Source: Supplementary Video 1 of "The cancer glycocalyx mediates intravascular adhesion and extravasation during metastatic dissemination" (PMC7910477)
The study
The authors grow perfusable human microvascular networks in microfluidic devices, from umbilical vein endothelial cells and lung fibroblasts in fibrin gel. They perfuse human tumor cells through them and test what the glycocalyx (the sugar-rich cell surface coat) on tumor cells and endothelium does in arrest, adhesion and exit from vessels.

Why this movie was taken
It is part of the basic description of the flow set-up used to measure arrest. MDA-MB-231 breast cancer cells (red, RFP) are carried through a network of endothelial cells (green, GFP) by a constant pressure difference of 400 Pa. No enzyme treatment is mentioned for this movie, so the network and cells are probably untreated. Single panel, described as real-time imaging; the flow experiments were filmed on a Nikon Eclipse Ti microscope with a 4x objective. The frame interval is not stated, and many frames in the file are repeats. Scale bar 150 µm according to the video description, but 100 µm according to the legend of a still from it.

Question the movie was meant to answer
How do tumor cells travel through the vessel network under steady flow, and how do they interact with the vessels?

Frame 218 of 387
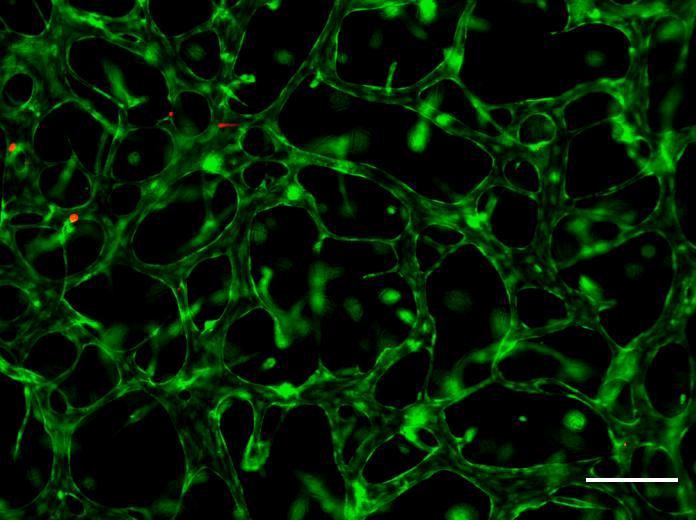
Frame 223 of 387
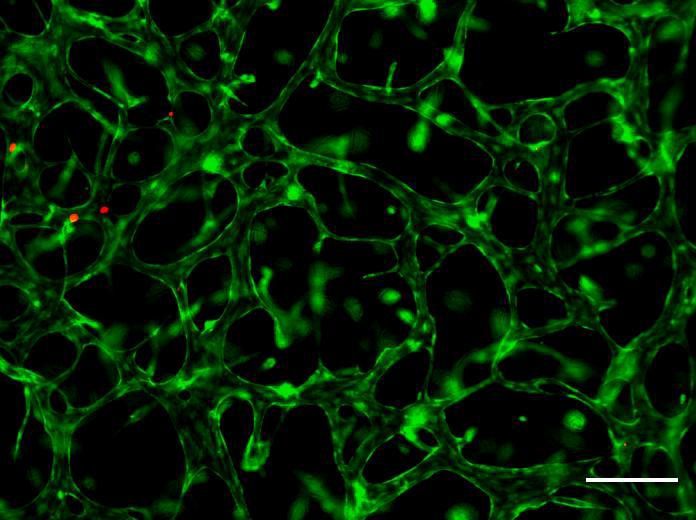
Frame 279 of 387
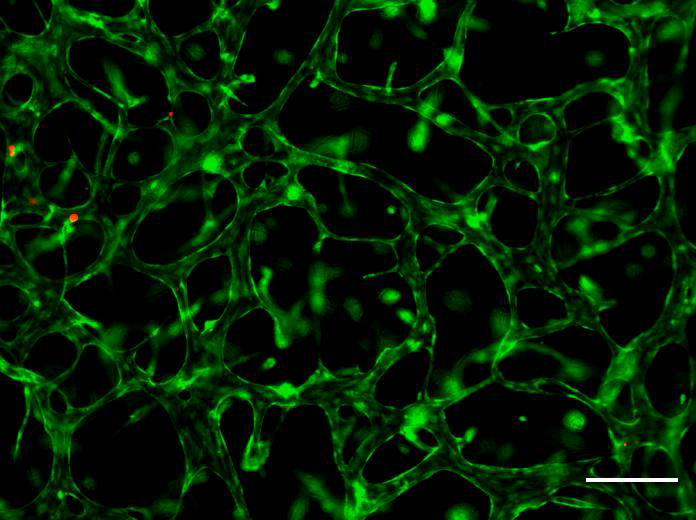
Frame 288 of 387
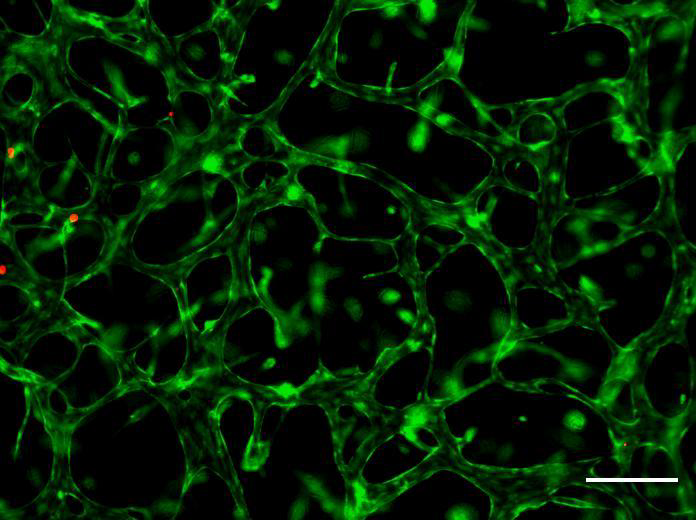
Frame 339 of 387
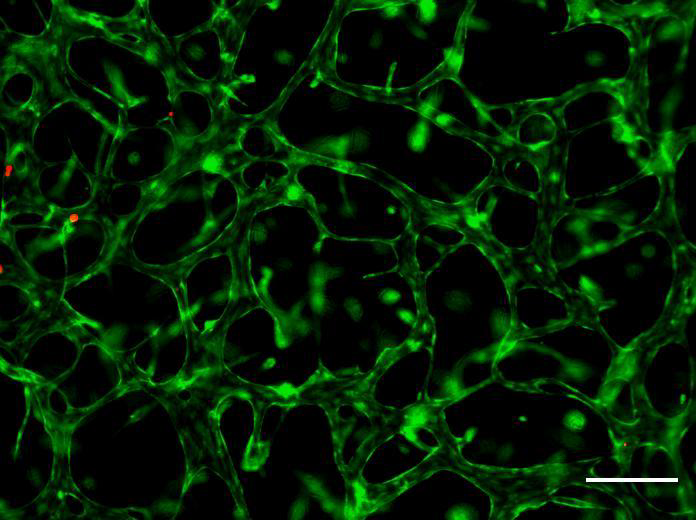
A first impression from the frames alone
A held, rounded tumor cell turns along its vessel, becomes two-lobed and then creeps as one unit. Seen: the RFP body starts compact, pivots from about frame 207, and by 279 is longer with a waist. By 329-339 it is two linked lobes about two cell widths down the vessel. The notes follow the lobes drawing apart to the end and report no RFP object reaching it. Inference: drag is pulling a cell away from a rear attachment, a cell is squeezing through a tight lumen, or a pair hidden end-on has rotated into view. Division or splitting off of a large fragment is also possible but less likely. Each reading means something different for intravascular arrest, because a slow two-body slide is neither firm arrest nor free transit.

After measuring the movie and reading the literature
Held cancer cell slips and looks two-lobed
One of four held cancer cells in this movie turned, slid about 40 micrometres along its small lab-grown vessel and came to look like two unequal linked lobes, but the film cannot tell one stretched cell from a small joined pair turning into view.

What could not be settled comes first. Whether this is one cell or two needs nuclei, a live view of the lumen and unclipped red, and the film has none. The one test I could run, a rigid two-lobed body turning into view with the display clipping built in, came out against my first reading: it reproduces the outline at each stage without any stretching.

What is seen is sound. A red body at the left edge keeps still for 205 frames. It turns to lie along the vessel, lengthens from 9 to 12.5 px, slides 25 px (about 41 µm) in small jumps and stops near frame 345. It then steps back slightly, and over the last 20 frames its two lobes separate from 6.4 to 7.5 px while the bridge dims from 0.90 to 0.53 of the weaker lobe. An arrested cell and a small body elsewhere do not move.

Counting narrows the claim. Of four held or slow whole-cell bodies in the movie, three shifted and one did not; only this one took a lasting two-lobed shape. Slipping is thus usual here, and the two lobes are a single event.

For one deforming cell: the whole body is the size of one tumour cell and each lobe (35 and 20 px) is below any whole cell in the field; the compact phase has fewer clipped pixels than stacked lobes should give (8-11 against 18-21); the front lobe moves on while the rear lags. For a small pair or a cell with a fragment: the rigid model's fit, the smooth growth of separation and red, and the arrested pairs in the paper. I put these at about 45% each. Newcomer, division, crawling and artefact are unlikely. The cause is untested: a nearby speck moved just before the pivot, which is one coincidence. The green layer is a still picture, so nothing can be said about wall or lumen. The timing, seconds to minutes, is inferred from abutting streaks and published bead speed.

The paper prints the slide, unremarked, as a red bar in Supplementary Fig. 2, and counts arrest only at the end. Nearest known work, opened, is PMC12376581: MDA-MB-231 cells shedding fragments in capillary-sized forks within seconds; doublets also separate there (PMC13197843). Here nothing was shed by the last frame. The other three movies are too slow to test it. It is a genuine but ordinary and ambiguous single event, and I score it low.

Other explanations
B. Small joined pair, or cell plus fragment, already present and turning into view: about 45%. For: the rigid model above fits the outline; smooth rise of lobe separation and red; the paper shows arrested pairs (Fig. 4B,C); a two-lobed body in Video 2 becomes compact. Against: lobes are below whole-cell size, too few clipped pixels in the compact phase (8-11 against 18-21 predicted; blur or compression could lower this), and two-lobe fits before frame 207 barely beat one ellipse.
C. Newcomer attaching, 3%: no jump, no arrival.
D. Division, 3%: unequal lobes; inferred timescale too short.
E. Active crawling, 2%: far faster than about 10 µm/h (Supplementary Fig. 3a) if frames are sub-second.
F. Imaging artefact, 2%: static controls exclude drift; depth blur may alter brightness.
Shedding of a fragment was not seen: 0 of 1.

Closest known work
Nearest, opened: PMC12376581. MDA-MB-231 and other cells shed nucleus-free fragments within seconds in capillary-sized bifurcations at 10-30 cm H2O; fragments 1.2-11.3 µm, mean 4.9; mean MDA-MB-231 shedding frequency 28.5%, against 3.6% in straight channels. Same: flow, cell line, unequal two-part bodies (lower lobe here about 8 µm across, from its area). Differs: bare engineered channels, nuclei stained, release actually seen.
Opened in passages: PMC13197843, MDA-MB-231 doublets, 51% dissociate at bifurcations. Same: two linked bodies separating; differs as above.
Search abstracts only: PMC11042361 (preprint of the first), PMC9072532 (MCF-7 transit states), PMC7156718 (MDA-MB-231 in constrictions), PMC7928530 (simulated adhesion).
Left as new: one unlabelled, unfinished instance in an endothelium-lined network. No new mechanism is shown.

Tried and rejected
My earlier argument that thinning and conserved length x width² show stretching is withdrawn: a rigid two-lobe model with clipping gives the same outline. The argument that lobes smaller than the compact outline exclude a pair is withdrawn for the same reason; only the comparison with other whole cells stands. Total red as a one/two-body test: rejected, clipped. A constriction fixed in the vessel: rejected for the slide, as the waist travels with the body. Newcomer: rejected. Vessel bore over time: impossible, green is a still. First region of interest cut the body, first control coordinates were wrong and a check failed; redone in checks. Two-lobe fits before frame 240 are not evidence for two bodies (error 226 against 240; at 387, 207 against 746).

